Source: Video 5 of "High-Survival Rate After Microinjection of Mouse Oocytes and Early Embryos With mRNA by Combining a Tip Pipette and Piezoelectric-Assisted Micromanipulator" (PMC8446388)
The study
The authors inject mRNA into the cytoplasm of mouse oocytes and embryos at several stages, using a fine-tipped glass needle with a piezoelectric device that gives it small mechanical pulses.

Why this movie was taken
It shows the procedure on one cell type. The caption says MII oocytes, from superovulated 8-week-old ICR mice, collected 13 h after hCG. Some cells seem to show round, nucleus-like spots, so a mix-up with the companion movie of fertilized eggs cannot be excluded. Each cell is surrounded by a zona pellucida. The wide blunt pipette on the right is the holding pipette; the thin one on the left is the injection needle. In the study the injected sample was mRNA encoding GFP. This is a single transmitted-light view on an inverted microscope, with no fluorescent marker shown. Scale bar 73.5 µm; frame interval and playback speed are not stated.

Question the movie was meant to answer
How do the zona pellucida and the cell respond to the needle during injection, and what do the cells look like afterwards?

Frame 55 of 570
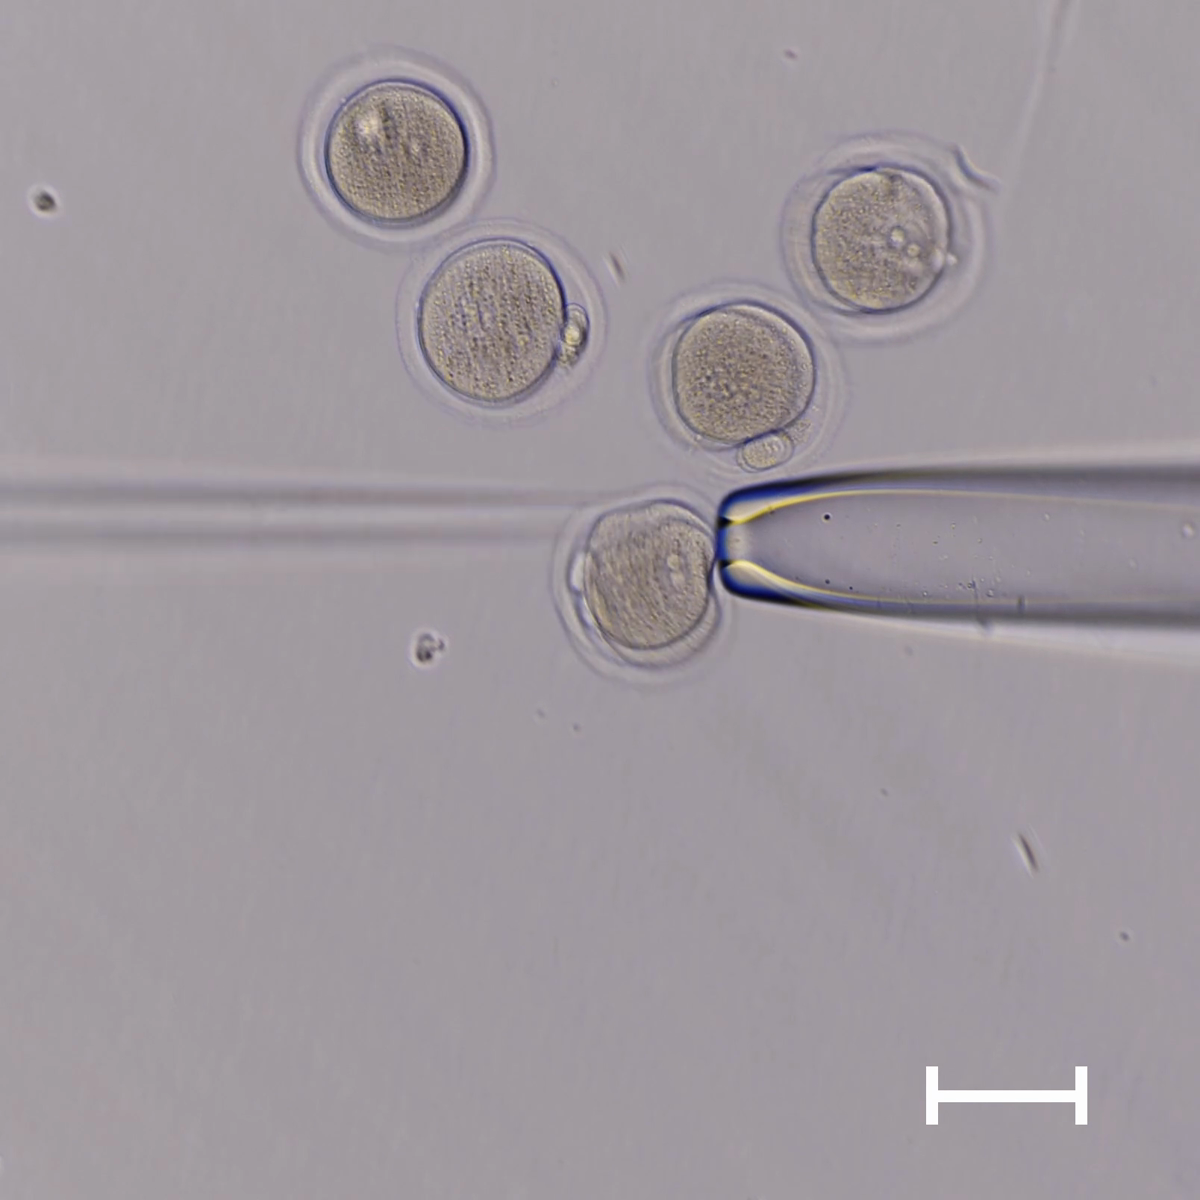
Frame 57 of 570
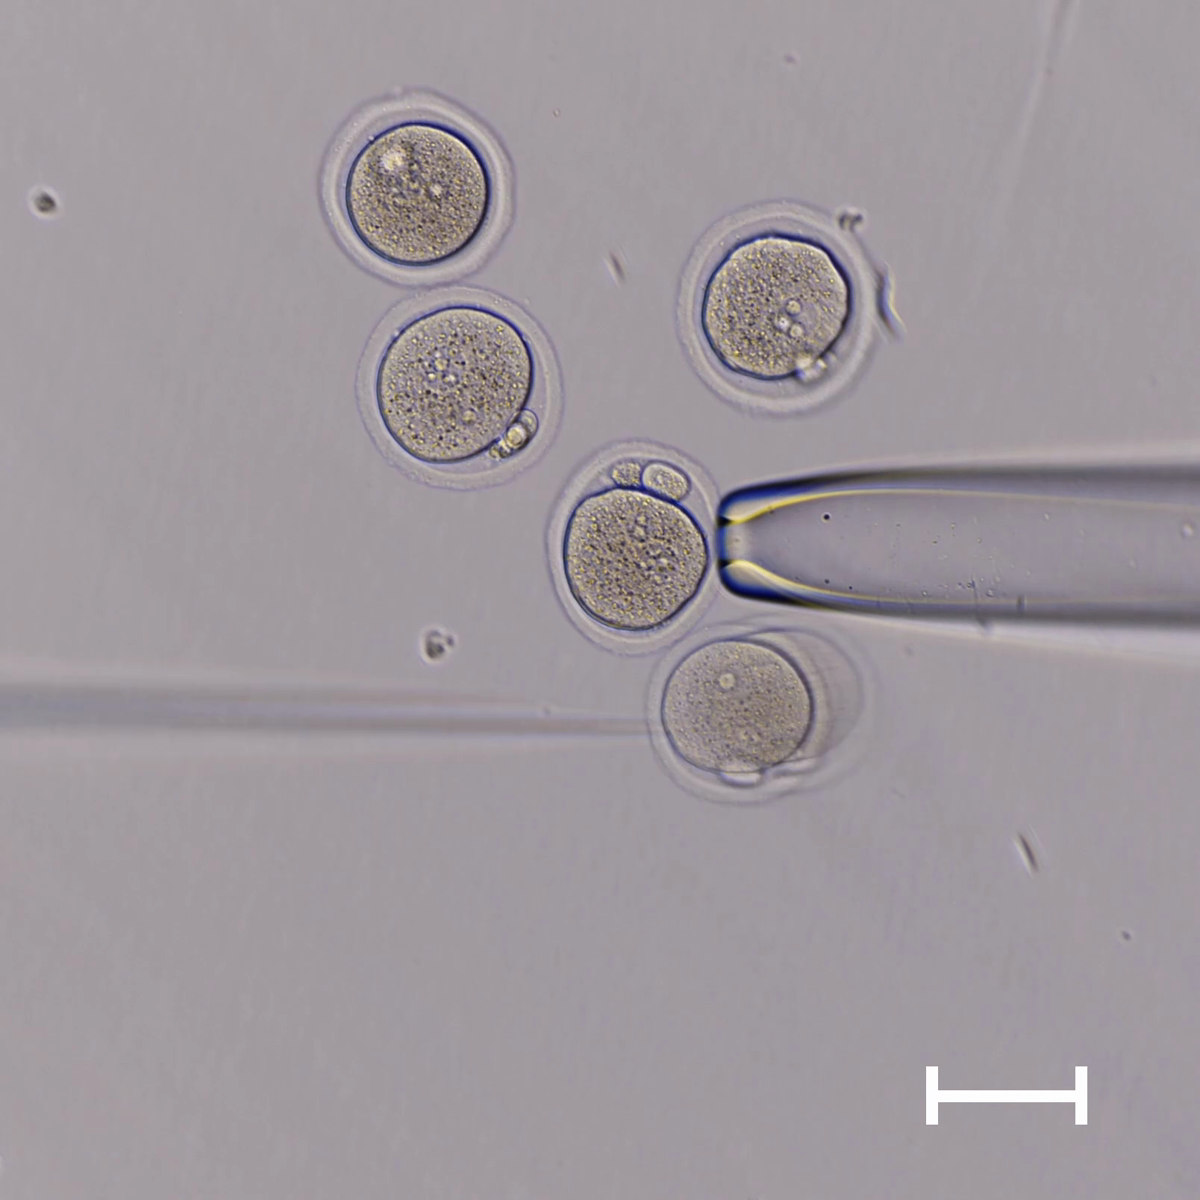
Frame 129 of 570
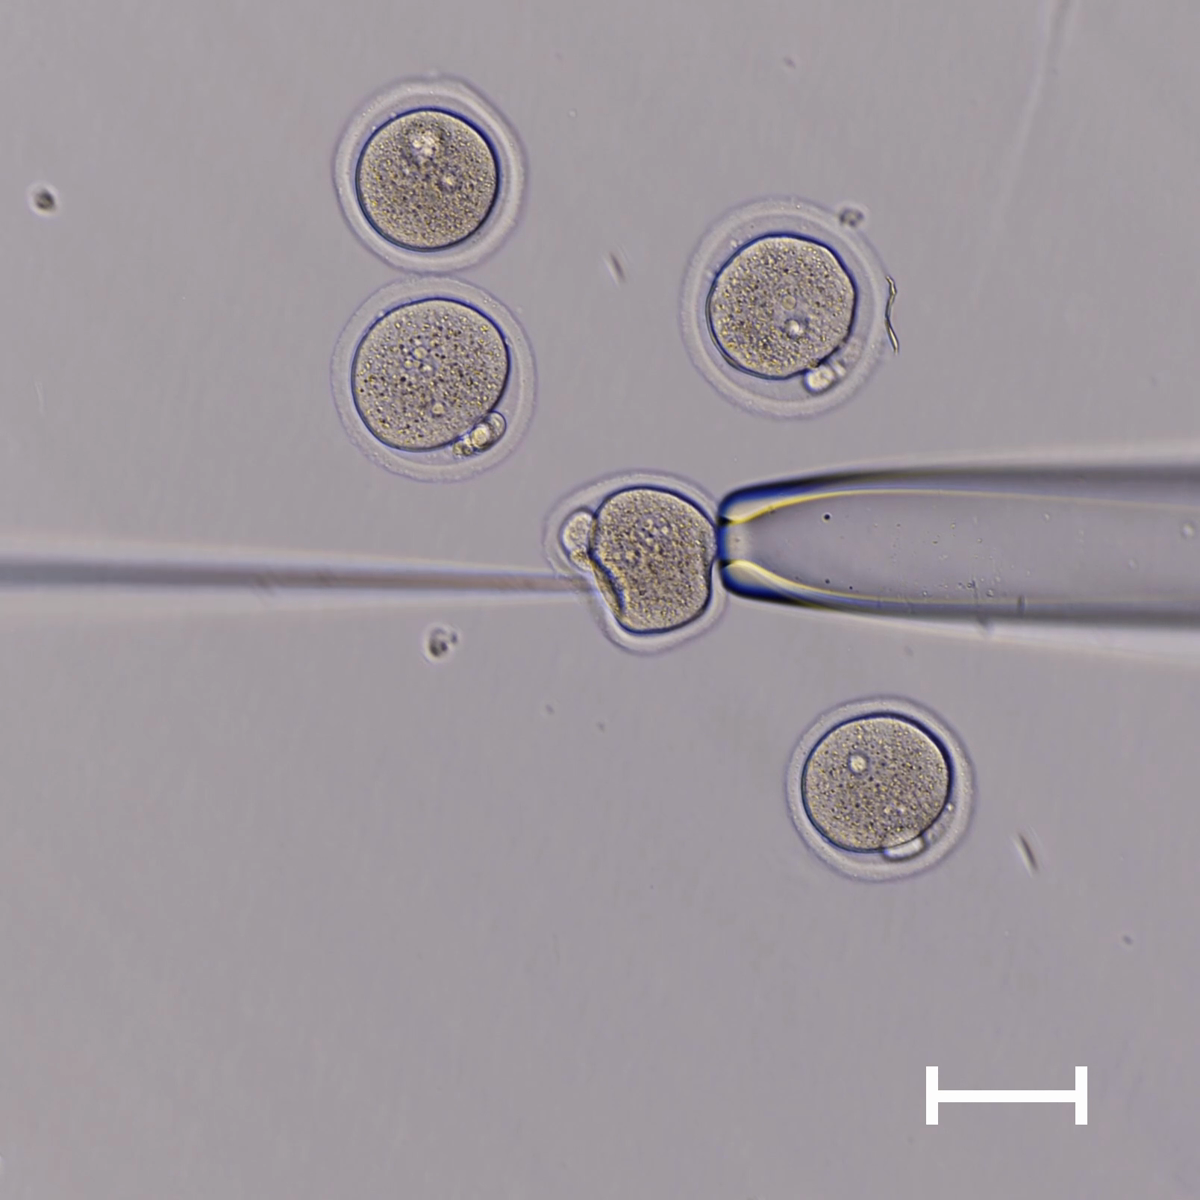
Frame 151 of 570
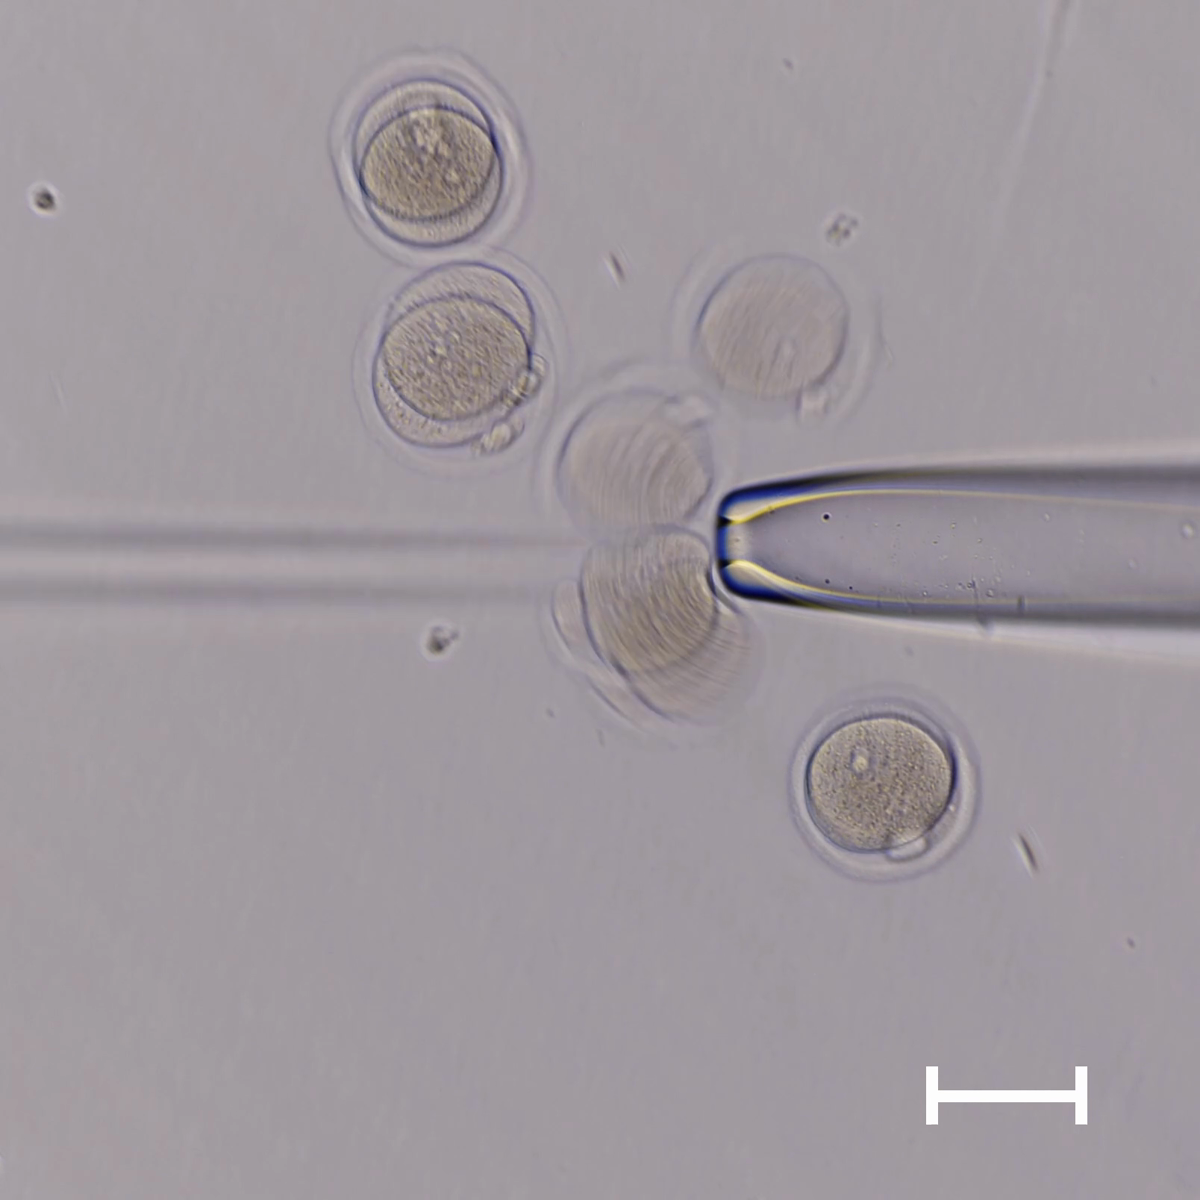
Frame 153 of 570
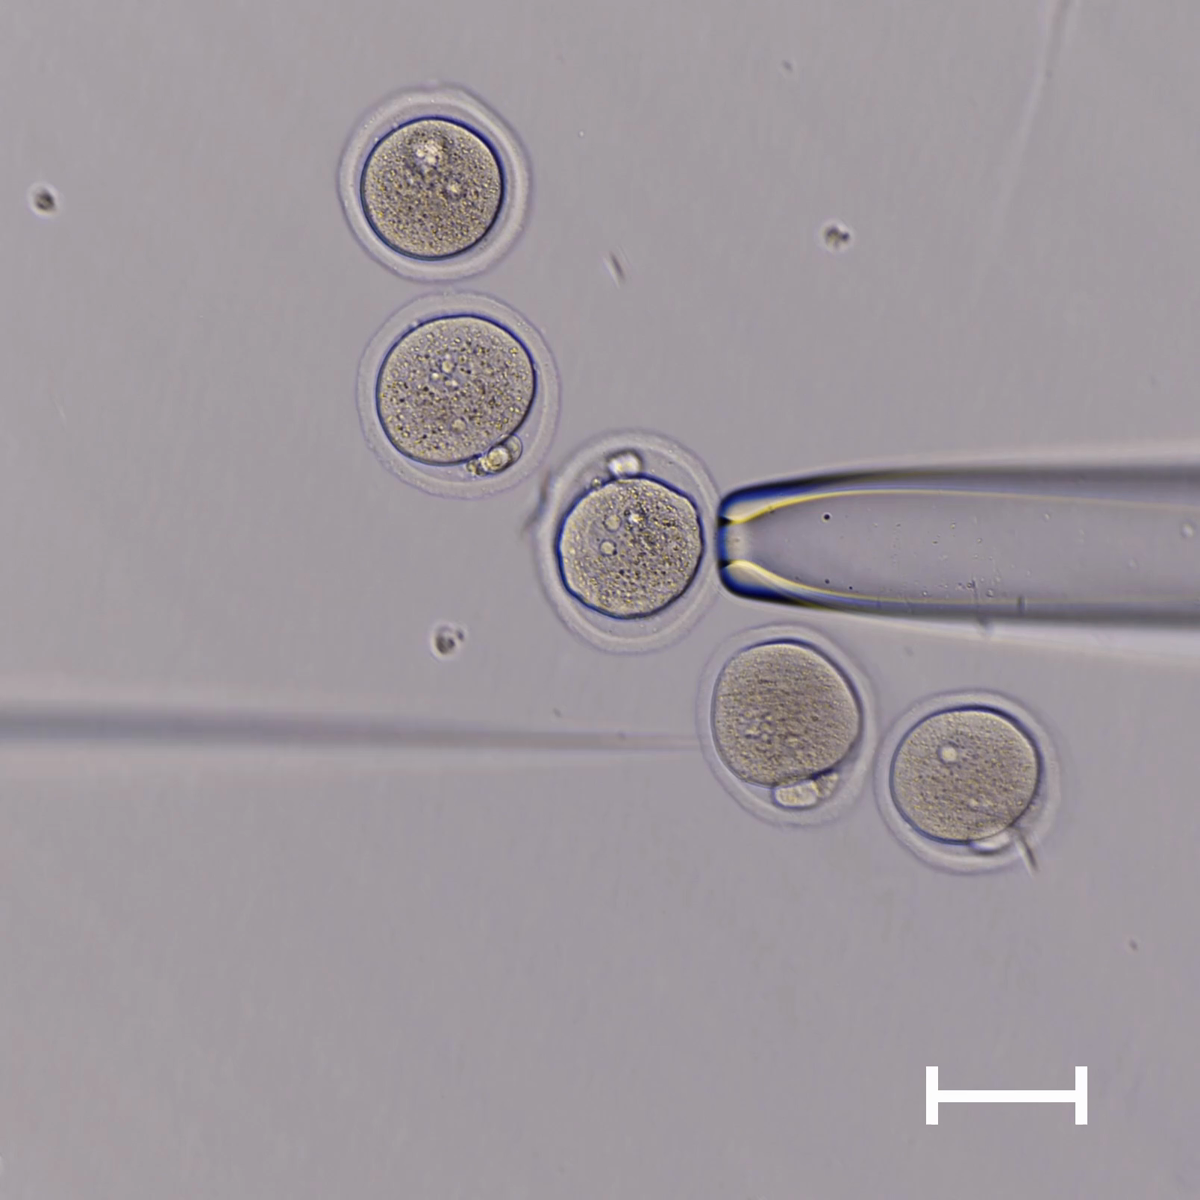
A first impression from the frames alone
An abrupt cytoplasmic patch appears during a steady hold in all five eggs and may mark membrane break and delivery. Seen (notes from full frame sequence): a compact darker patch 8-12 µm wide appears within about a frame near frames 44, 138, 237, 345 and 439. It comes while the dent is steady, not during the advance. Inference: a piezo pulse breaks the stretched membrane and a small volume enters, so the patch could serve as a label-free delivery mark. Compression or a focus jump is less likely because the needle and most other granules barely change, but neither is excluded.

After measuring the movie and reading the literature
Dark spot marks liquid entering a mouse egg
In five of five injected mouse eggs a dark spot about 8-9 micrometres wide appeared ahead of the needle in the same video frame in which the dented membrane began to spring back, which is best explained by the injected liquid entering the cell, a kind of sign that injection protocols already tell operators to look for.

When a mouse egg is injected, its soft membrane folds inward around the needle before it breaks, so the operator needs a sign that the tip is inside. The first reader saw a dark patch ahead of the dent and proposed that it marks membrane break and delivery.

What decides this cannot be tested here: there is no dye, no record of pulses or pressure, no pulse-only control and no GFP value for a filmed cell. One comparison also speaks against a general mark: none of four GV-oocyte windows showed the patch, although GV oocytes in Figure 5 express GFP.

Within this movie the patch is real, in five of five eggs. After a nearly still hold, a spot 7.8-9.4 um wide darkens on the needle's line, starting at frames 44, 138, 237, 345 and 439. It is weakest in egg 5. Smoothed darkening is 19-21 grey levels, against at most 6 in the hold just before; the needle stays in place and distant granules keep their sharpness. Neighbouring eggs show no such spot in the difference maps.

Two things accompany it. Tracking the membrane edge shows no movement along the needle in the frame before onset and 1-2 px of movement back in the onset frame, in five of five eggs. This corrects the claim that the dent stays steady. Granules near the patch also shift outward in five of five, as added volume predicts, although recoil of the whole cell contaminates this in eggs 2-5. One press without injection left no visible patch, which argues weakly against compression alone and says nothing about a pulse. The paper describes an injector already expelling when a small piezo pulse is given. Membrane break with entry of a small bolus is therefore the best explanation, about 85%. The timing of the pulse, the content of the bolus and the reason for its darkness are inferred.

Companion movies give similar patches in two of two 2-cell windows and two of three 4-cell windows, one of them weak. The COC movie is not testable. File labels are unreliable: two movies do not match their captions, so this one may show fertilized eggs.

The paper does not describe or measure the patch. The principle is known: a mouse zygote protocol uses a droplet at the tip and movement inside the cytoplasm as proof of injection (PMC6526459). Only the measurements in five eggs are added here. This is a sound observation with an ordinary explanation, so interest is low.

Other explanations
1. Piezo pulse stirs or injures cytoplasm with little net delivery, about 8%. For: no pulse-only control; pulse times unknown. Against: outward displacement 5/5, darkness remains after withdrawal in egg 1. The press-only case does not test a pulse.
2. Rebound or compression of cytoplasm after the membrane breaks, liquid contributing little, about 6%. For: patch and membrane movement start in the same frame in 5/5; flow in eggs 2-5 is mixed with recoil. Against: granules near the patch move away from it; in egg 1 the darkening is nearly complete at frame 44-45 with only 1-2 px membrane movement.
3. Focus, stage or compression artefact, about 1%. Against: hold-period null about 3-9 times smaller, needle and distant sharpness steady, five repeats.

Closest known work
PMC6526459 (opened), nearest: mouse zygote cytoplasmic injection. Operators pause to see a small droplet round the tip, break the oolemma, then 'look for movement inside the cytoplasm' as proof the mix went in; no movement means an unbroken oolemma. Same: a label-free transmitted-light cue of membrane break and delivery. Different: constant air pressure, no piezo, no measurement. Left as new: only the measured size, darkening and same-frame membrane movement in five piezo-injected eggs.
PMC3140481 (opened): robotic zygote injection; used an oil droplet to see deposition and calibrated volume by pressure and time.
PMC8446388 (opened): the source.
PMC10034491 (not opened; abstract opening seen): injection parameters in cultured cells.

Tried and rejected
Automatic darkening search: found eggs 1 and 2 but gave many false hits from stage moves and edges and did not list eggs 3-5 among its top hits, so it only served to choose windows. Neighbour-egg numbers: most test points fell at or outside egg edges, and egg 4's neighbours moved (-7.4, -11.2), so the numbers are not relied on; only the inspected maps are. Optical flow in eggs 2-5 includes whole-cell motion. Volume was not calculated, since patch depth and dilution are unknown. GV windows: no patch in 4 of 4, against a universal sign. One 4-cell window (near 279): no clear patch.

